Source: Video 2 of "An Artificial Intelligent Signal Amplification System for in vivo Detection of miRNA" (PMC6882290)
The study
The authors design a microRNA probe made of two synthetic double-stranded DNAs, SQ (signal and quencher strands) and FP (fuel and protect strands), intended to react with a target microRNA such as miR-484. They test it in solution, cells, mice and human liver samples.

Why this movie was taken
It is part of the physical characterisation of the probe. It is a high-speed atomic force microscopy recording of DNA on cleaved mica, in Milli-Q water, with NiCl2 in the diluted sample; there are no cells and no fluorescence. The text cites Movies 1 and 2 together for SQ/FP, and Movie 3 for the reaction after miR-484 is added. This one is therefore probably DNA without target; whether it is SQ, FP or both is unsure. In the usual AFM display, brighter means higher; the paper does not state the colour scale. Single panel, 200 × 200 pixels, 110 frames. Frame interval and scale are not given.

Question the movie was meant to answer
What do the probe DNAs look like on the surface, what size are they, and how do they behave over time?

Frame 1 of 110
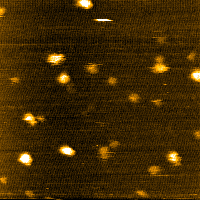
The probe DNAs lie scattered on mica as separate, compact particles, held but not all firmly. Both DNA and mica are negatively charged, and in other AFM work Ni²⁺ bridges the two; here it probably does the same, with binding strength setting how freely each molecule moves. The probe has two duplexes, SQ (signal and quencher strands) and FP (fuel and protect strands). The names suggest strand displacement: miR-484 would pair with SQ and free one strand, then fuel would release the miRNA to act again. This movie probably lacks target, so it asks how the unreacted DNA looks and whether it stays put.

About two dozen particles are present, with bare mica between most of them. Many are low and rounded, plausibly single short duplexes broadened by the tip, while a handful stand much taller and are probably clusters of several duplexes, although salt deposits or other contaminants are possible. A few touch or carry a smaller lobe, so neighbours may be associating or may simply have landed together. Ragged edges and single-line streaks suggest some DNA shifts, or is pushed by the tip, within one scan. Without a scale, neither length nor SQ versus FP identity can be read.

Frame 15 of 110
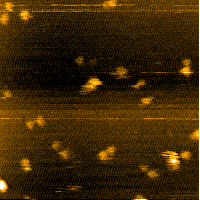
Two populations now separate: low DNA particles that stay anchored, and taller material that comes and goes on top of them. In a close pair toward the lower left, tall material sits first on one member, disappears, then sits on the other, and finally both members are low. The other tall particle at lower left, present in every earlier scan, is replaced in the latest scan by a low one, while a tall particle appears nearer the corner. The paired lobes farther left persist after losing their cap.

This refines my earlier reading of the tall particles as simple clusters: many are probably low DNA carrying a loosely held passenger, perhaps a DNA clump or nickel salt, which is known to precipitate on Ni²⁺-treated mica (PMC12478299). Weak Ni²⁺-mediated contacts could let passengers hop, but tip pushing fits the streaks equally well. Because the low particles survive, losing height is not evidence of strand displacement.

In the latest scan, the upper particles move sideways together while the lower ones stay put, which is a scan offset rather than DNA migration.

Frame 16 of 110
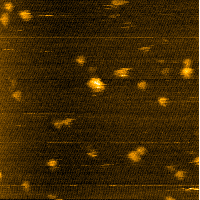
The anchored DNA particles keep their neighbours while loose material continues to exchange around them, with no sign of a probe reaction. The lower particles have all moved sideways by nearly the same distance, the joined pair at lower centre and the low pair at lower left included, while the upper ones barely move. Between them the displacement grows steadily from one scan line to the next, so the earlier offset crept in partway through the previous scan and the DNA did not migrate.

Once that is allowed for, the tall particle at the lower left has become low, another case of a passenger lost from surviving DNA. The central ragged particle instead becomes taller and more compact, perhaps by gaining or reorganising material, though a changed tip contact could look similar. Faint, streaky patches on formerly bare mica toward the upper right are probably weakly held molecules caught for only a few lines, possibly DNA; one scan cannot show whether they have bound.

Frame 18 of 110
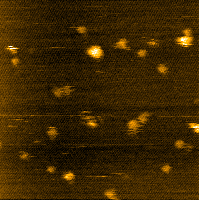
The anchored DNA keeps its layout while weakly held molecules around it keep rearranging, so adhesion still differs from site to site. The whole arrangement is displaced toward the top, carrying the uppermost particles out of view and bringing others in below. This is a jump of the scan area, which also imaged one particle repeatedly in the intervening scan, so it is neither desorption nor fresh binding.

Beside the small particle at lower centre, a second lobe appears and then breaks into streaks, as if a neighbour was caught but never firmly bound. At lower right, a faint satellite leaves one side of an anchored particle and another appears on the opposite side: either one molecule hopped or two exchanged. A faint site at the left briefly stands tall, probably visited by a passenger.

The central particle stays tall and compact, making a one-scan tip effect less likely. Nickel-bridge turnover and tip pushing could both drive the mobility; neither implies strand displacement.

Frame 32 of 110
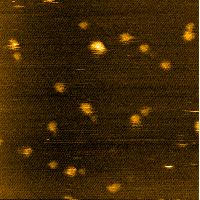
The anchored DNA again outlasts most of its visitors, although not every low particle is permanent. At the lower centre, a very tall passenger settles where the streaky lobe had been, shifts onto the small neighbouring particle and then disappears, leaving that neighbour low. A modest particle later occupies the first site and holds for at least two scans, now with the neighbour faint beside it. This repeated capture suggests a sticky spot, perhaps residual DNA or better Ni²⁺ bridging.

The joined pair at left, stable through several scans, then abruptly becomes one compact particle at the left lobe's position. The right lobe either detached or merged into it, so my earlier view that these low lobes simply persist needs softening. At lower right, two formerly stable particles are reduced to streaks in the latest scan; one had streaked before and recovered, so loss is unproven.

Tip forces or bridge turnover could explain all this, and height alone cannot indicate strand exchange.

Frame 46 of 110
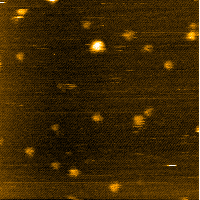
The DNA surface stays in a capture-and-release regime: anchors hold while loose material moves between them. A tall particle beside the low anchor at upper left jumps away toward the centre, disappears, returns, then is gone again, with a tall one now nearer the top edge. It may be one roaming clump or several, since no scan catches the path. The low anchor never moves.

The formerly joined particle left of centre regains a right lobe, becomes compact, gains a smaller lobe at a different angle, then shrinks and is now only faint streaks. Repeated lobe exchange fits detachment and recapture better than the merger I allowed earlier. Near the middle, the modest particle leaves quickly and its faint neighbour grows taller, perhaps taking up material; later a tall visitor briefly returns to the vacated site.

At lower right, one streaking particle recovers for several scans, then is lost again, probably because weak Ni²⁺ bridging fails under tip force. None of this indicates strand displacement.

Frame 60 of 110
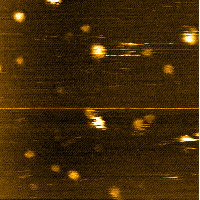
Traffic of tall material is heavier now, and much of it goes to spots that DNA or earlier passengers already used. At upper left, a tall clump covers the low anchor for several scans, then leaves it unchanged. Beside the particle near the middle, tall material lands twice and a low lobe stays behind, on the spot where passengers stood before; the particle itself now carries a tall, ragged cap. At lower right, one scan catches a clump smeared along a slanted track, displaced with each scan line as tip dragging would do. Soon afterwards a low particle is back where the streaking one had been lost. Recapture at sticky spots explains these returns best, though clumps could also shed DNA there.

Some anchors fail before any clump settles on them. A lower-left anchor fades before a tall visitor occupies its site, and almost nothing remains once that leaves. Right of the tall central particle, an anchor turns streaky and is absent for two scans before tall material sits there for about eight; now only streaks are left. Weak Ni²⁺ bridging or tip drag could cause the losses, so clumps need not have displaced this DNA, and strand displacement is not needed.

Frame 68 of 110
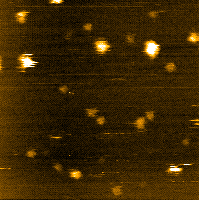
Tall clumps keep docking on low anchored DNA, and at the best-resolved sites the DNA outlasts them. The particle near the middle loses its tall cap, takes up another several scans later and is low again now. Tall material also settles on the low anchors at left and to the right of the central particle, staying for several scans, sometimes ragged, sometimes compact. Several sites are capped in the same scan, so more than one clump is roaming. Anchored DNA may hold clumps through shared Ni²⁺ bridges, or may simply stop clumps pushed by the tip.

Emptied sites also refill. The spot of the lost lower-left anchor, now left of the middle group, holds a low particle again in three of four scans before it empties. Toward the right edge, a low particle is back at its old spot after tall traffic crosses there, but it stands clearly lower than the one seen before. Recapture at a sticky patch fits both better than random deposition. Left of centre, a barely visible particle becomes clearer after repeated streaky contacts. A faint particle is back near the anchor lost to the right of the central particle. None of this requires strand exchange.

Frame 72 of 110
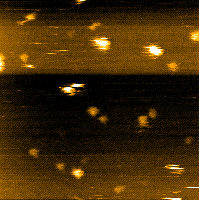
Roaming material still docks on anchored DNA and leaves, and one scan records a probable path. A tall streak on the anchor near the bottom edge runs into a low, slanting trail toward the streaky lower-right site, and that anchor is low again in the next scan. Scan offsets elsewhere show that lines are recorded from bottom to top, so the material probably left the anchor and moved outward as the tip advanced. Displacement a little with each line fits tip pushing better than free hopping, though diffusion could contribute.

At left, a clump compacts on its anchor, then leaves the low DNA with a streaky satellite. The last scan shows ragged tall material on the low particle left of the middle; it could be the same clump, but its route is unseen.

The tall particle at upper left slides sideways and is absent for one scan before a particle reappears nearby, so it is loosely held, while the low anchor below it stays in place throughout. The slanted tail now is scan shear, and the abrupt background bands are a baseline change, not DNA coverage. The faint particle right of centre is lost again. Such weak binding needs no strand exchange.

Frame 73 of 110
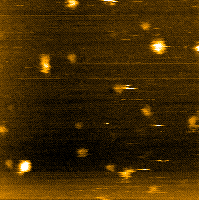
The anchored DNA mostly keeps its layout, while capped and weakly held sites change within a single scan. Nearly everything has moved sideways by a similar distance, less so near the bottom edge, so the scan area has shifted again. The tall particle at lower left has probably just entered the view and need not be newly bound.

With the shift allowed for, the low particle left of the middle has lost its ragged tall cap, and only a narrow tall streak remains beside it. A clump probably detached or was pushed off, while the DNA beneath again survived. One member of the low central pair is gone, with only a brief streak near its expected site, whereas its partner remains. A faint low particle appears on formerly bare mica, consistent with recapture or deposition, though its source is unseen. The brightest particle of the lower group becomes lower and lobed, as if it lost or rearranged material. Uneven Ni²⁺ bridging plus tip force could explain these changes without strand exchange.

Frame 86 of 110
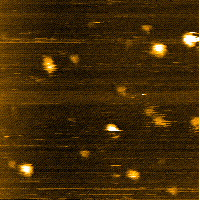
Weakly held DNA keeps coming back to spots it had left, while tall clumps keep passing through. In the low pair right of the middle, the missing member is back one scan later, low and in its old place, before a tall visitor lands on it. It then disappears and returns several times, and is now broader and ragged beside its steadier partner, as expected for a molecule held by few Ni²⁺ contacts.

Below the middle, material gathers on the spot where the lower-left anchor had been lost long before; the view has since moved sideways. Streaks there give way to a low particle for a scan, then to an almost empty site, a ragged patch, a tall clump, a low particle again, and now a tall cap that ends abruptly partway through the scan. Nothing holds there for long. Repeated return to one spot suggests a sticky patch of mica or residual DNA.

Tall material also visits the low particle left of the pair, then goes, while the DNA remains. At the upper right, streaky material comes, vanishes, and a compact tall particle sits there now. The lobed lower particle is compact again, so its change was transient. Weak bridging plus tip force still suffices, without strand exchange.

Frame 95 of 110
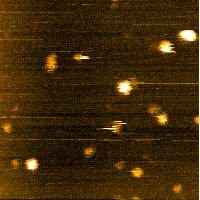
Binding stays reversible at the weak sites, and one long-lived anchor is now lost. Just above the tall particle at upper right, a low particle that had held for nearly eighty scans is gone at the start of this interval and does not return. A very tall clump stood nearby one scan earlier, so clump, tip or a failing Ni²⁺ bridge could have removed it.

Below the middle, the capped site becomes fully tall, then is empty for two scans. Tall material returns, shrinks to a streak, and now leaves streaks over a small low remnant, so nothing there is held firmly. In the pair right of the middle, the outer member vanishes, returns faintly and is now the taller one.

Near the middle, the low anchor is twice reduced to streaks yet recovers both times, the second time as a broad, two-lobed shape, and now carries a tall clump. Above right of it, a low two-lobed patch becomes a slanted smear, then is gone, consistent with loose material pushed by the tip. Two low particles have lasted several scans, one near the left edge and one beside the lower-central particle. Tall clumps keep changing places along the top. Strand exchange is not needed.

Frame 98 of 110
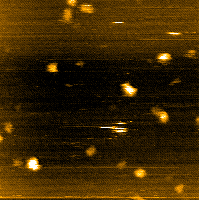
Loose, low material leaves the newly capped DNA near the middle and moves away across the mica, while most older anchors stay. A faint satellite first firms up beside the tall particle, then is gone as a curled streak appears farther out, followed by a slanted one. One molecule dragged by the tip, losing and remaking Ni²⁺ contacts, explains this best, although separate visitors cannot be excluded. The tall central particle is now longer and less uniformly tall, perhaps from rearrangement, but the upper half of this scan is distorted by a scan-area shift. That shift also probably brought the low group at the top edge into view.

The very tall clump at upper right breaks off in the next scan, leaving a small remnant that vanishes; a low, ragged particle is now near its site. The pair right of the middle briefly loses its low inner lobe and regains it, while the taller outer one stays, so both members can detach. The site below the middle streaks in every scan, so material lingers there without settling firmly. None of this indicates strand exchange.

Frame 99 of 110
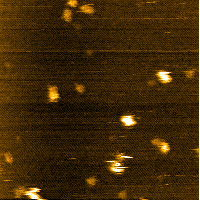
The anchored DNA holds while loose material gathers at one site and leaves others. Below the middle, where only isolated tall streaks showed before, a low remnant now sits with a broader tall clump just beneath it. The clump stays for many scan lines, but its ragged outline shows it is still weakly held, probably by few Ni²⁺ contacts under tip force. The slanted streak that had moved away from the central particle is gone, so that molecule probably desorbed or was dragged farther off.

The central particle is compact and uniformly tall again, so its lengthening was either reversible or scan distortion, not lasting rearrangement. The pair right of the middle keeps both lobes. At lower left, the tall particle has become ragged and its low satellite clearer, as if that contact loosened.

Most particles appear lower because the scan-area shift has finished; the DNA did not migrate, and the longer left-hand particle may simply be less compressed. Nothing here requires strand exchange.

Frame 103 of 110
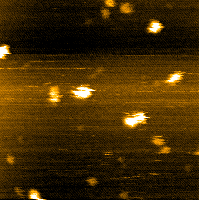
Tall clumps leave some anchored DNA and settle on others, and the particle near the middle shows its low DNA again. Its cap, in place for about six scans, comes off: the site is first low and streaky, then a small low particle, and finally carries a broad two-lobed clump. The DNA seen there before capping has outlasted the load, as at other anchors.

The clump below the middle breaks into streaks and leaves a faint remnant while a tall one briefly covers the anchor at the bottom edge. It may have moved there, but no path was caught. The low particle left of centre grows a tail, then a separate streak, and is now buried under a clump, so material was probably lingering nearby beforehand. The pair right of the middle drops to one ragged lobe, then shows two, now separated.

The tall particle near the top arrived one scan ago and stayed; its sideways jump matches its neighbours and is a scan-area shift, which probably also revealed the one at the left edge. Reversible docking through weak Ni²⁺ contacts, aided by the tip, still fits; strand exchange is not needed.

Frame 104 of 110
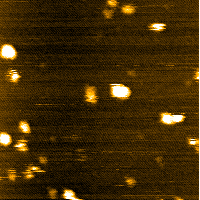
The largest clumps settle onto their DNA sites while the arrangement beneath holds. The clump burying the low particle left of centre changes from ragged to broad, compact and uniformly tall, as if it gained Ni²⁺-mediated contacts or packed more tightly. The central site keeps its two-lobed load, and the elongated DNA beside the compact clump remains.

Elsewhere contacts loosen. The tall particle near the top is reduced to a short set of streaks, as if partly detached or dragged by the tip, while the upper lobe of the pair right of the middle takes on a tall streak. The streaks at the site below the middle are gone, so that material has probably left. The low anchor at the bottom edge is missing, with only a weak streak beyond its place; it lay so close to the edge that loss and a slip out of view cannot be separated. Its low neighbour keeps its position.

The middle and lower DNA has moved sideways together, completing a scan-area shift that began partway through the last scan, so the crowd now along the left side is newly viewed, not newly bound. Nothing here requires strand exchange.

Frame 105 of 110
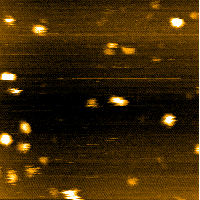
Several of the largest loads come apart while the DNA holding them mostly stays. The two-lobed load at the central site loses its outer lobe, leaving one compact, ragged-edged particle. The clump that had just become compact over the low DNA left of it is smaller and unevenly tall, so the tighter packing I inferred last time did not last, although scan compression and a darker baseline exaggerate the loss. The streaky clump near the top is reduced to thin, low streaks, probably a remnant left by detachment or tip dragging.

At the paired anchor, now at the right edge, the upper lobe vanishes as the lower one becomes taller, consistent with a passenger moving across, though no path was caught. At lower left, by contrast, a streaky particle becomes more compact, perhaps by regaining Ni²⁺ contacts.

The upper DNA is displaced downward and compressed by another scan-area shift, so the particles along the top, including the tall compact one, are probably newly viewed. No strand exchange is needed.

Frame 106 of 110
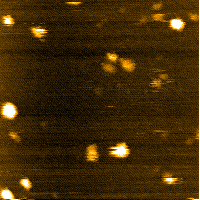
Some anchored sites shed their tall load while the DNA beneath stays. The central particle, compact last time, is now mostly low with a few tall streaks, so its clump has probably loosened or is being dragged off by the tip. Below the tall left-hand particle, the elongated DNA loses its tall streak and is plainly low, another passenger gone from a surviving anchor.

The clump left of the central site is broad and tall again with a ragged flank, so scan compression probably accounted for much of its apparent loss. Likewise, the thin streaks I read as a clump's remnant now resolve into two low, ragged particles; compression had hidden weakly held DNA there.

Beside the tall compact particle near the top, a low particle appears with a thin streak toward that neighbour, probably captured or shed material. The lower-left group leaves the view because the scan-area shift is ending, not by desorption. None of this requires strand exchange.

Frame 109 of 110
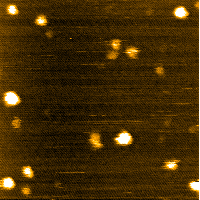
Loads are lost and regained at the same anchors, so the sites outlast any one visit. At upper right, the tall compact particle breaks into two short streaks, leaves only low material with a brief tall streak nearby, then returns tall at the same site. Its low, tethered neighbour is gone within one scan and does not return, so that capture was brief.

The central particle's load stretches into a slanted tall streak, becomes lower and ragged without exposing the bare low DNA, then is taller again, so part of the load probably stayed on. Meanwhile a tall clump appears beside it at the lower right edge, fragments and recovers; some material may have been dragged across, but no transfer is seen. The clump left of the central particle stays, becoming more compact, and its elongated neighbour persists.

Of the two ragged low particles at upper right, one compact particle remains; the other probably desorbed. Near the upper left, a small low particle is seen for the first time in the latest scan. A scan-area shift moved everything upward and briefly lengthened one particle. Weak Ni²⁺ bridging plus tip force still suffices, without strand exchange.

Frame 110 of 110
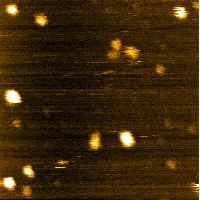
The central site sheds its load once more and keeps its DNA: the ragged tall material is gone, leaving one compact low particle in the same place. This supports reading it as low DNA under a removable cap. The clump at the lower right edge falls to a few streaks, and the tall one at upper right is interrupted line by line, so both are probably being lifted or pushed as the tip crosses them. The clump left of the central site stays tall but loses its left flank, perhaps by repacking.

The small low particle near the upper left, first seen one scan ago, has vanished, so it was probably caught only briefly. New streaks on bare mica left of the elongated DNA and below the upper trio show loose material still moving, source unseen.

The movie ends as it began, with no net reaction visible: unevenly anchored DNA exchanging weakly held material, probably through Ni²⁺ bridging and tip force. Without a scale, true sizes and SQ or FP identity remain open.

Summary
Probe DNA lies on mica as compact particles, probably held by Ni²⁺ bridges between two negatively charged surfaces. In other work Ni²⁺ gives a range of binding strengths, and at about 1 mM DNA is only loosely bound (PMC12478299); uneven bridging would explain why some particles hold while others slip, streak or vanish. From frame 1, low particles, plausibly short duplexes, sit among taller ones. By frame 15, tall material was leaving low particles that survived it. Capture and release continued through frame 46, and tall traffic was heavier by frame 60. Several low particles were lost and later replaced at the same spots: at lower right (lost at 46, back by 51), at lower left (lost by 53, revisited through frame 100) and in the pair near the middle (lost at 73, back at 74). One anchor near the top, low since frame 9, vanished for good at frame 87. The central DNA took a tall cap at frame 95, lost it by 101–102, was loaded again and ended low. Trails in frames 48 and 69 show material displaced line by line, so the tip probably drives part of the motion. Scan-area shifts (frames 15–18, 72–73, 98–99 and 103–109) changed which DNA was in view. The frame interval is unknown, so no rates can be given.

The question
The movie answers this partly. Appearance is clear: separate, mostly rounded low particles, some paired, plus taller ones that can saturate the display and are probably clumps or contaminants (frames 1, 46 and 110). Behaviour is fairly clear: many low particles persist for many scans, while loose material docks, moves and leaves (frames 15, 46, 86, 103 and 110). Tip pushing and spontaneous motion cannot be separated. Size is not answered, because there is no scale and the tip broadens short DNA. SQ and FP cannot be told apart, and the absence of target is an inference. The companion Movie 1 also mixes low and tall particles; Movie 3, described as made with target, shows about twice as many particles, many of them elongated, but without a shared scale or known loading this cannot be read as a reaction. No strand exchange was recognised here, but height alone could not exclude it.

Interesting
1. Tall material repeatedly docks on the same low particles (frames 15, 60–68 and 95–110), and at the sites that switched between low and tall about three quarters of departures left a low particle. Anchored DNA may bind clumps through shared Ni²⁺, or merely obstruct clumps pushed by the tip; the clumps may even be nickel salt, which precipitates on Ni²⁺-treated mica (PMC12478299). Repeated docking is well supported; its cause is not. High-speed AFM can break even strong biotin–streptavidin bonds (PMC7496922), so vary tip force and NiCl2, and image NiCl2 without DNA or after DNase.

2. Lost low particles are replaced at the same places, sometimes many scans later (frames 46–51, 53–79 and 73–74). A sticky patch of mica or residual DNA may recapture molecules, or the same molecule may stay but move too fast to be imaged. The return to the same sites is well supported; the cause is a guess. This also weakens the idea that clumps shed new DNA. Rinse away free DNA, then see whether emptied sites still refill.

3. Paired low particles lose and regain a lobe, once at a different angle (frames 32–46, 73–95 and 96–97). Duplexes may associate weakly, for example by blunt-end stacking, which joins DNA origami blocks on mica (PMC5312864), or may share a sticky patch. The lobe exchange is moderately certain; the mechanism is a guess. Compare duplexes with altered ends, and test whether pairs exceed chance.

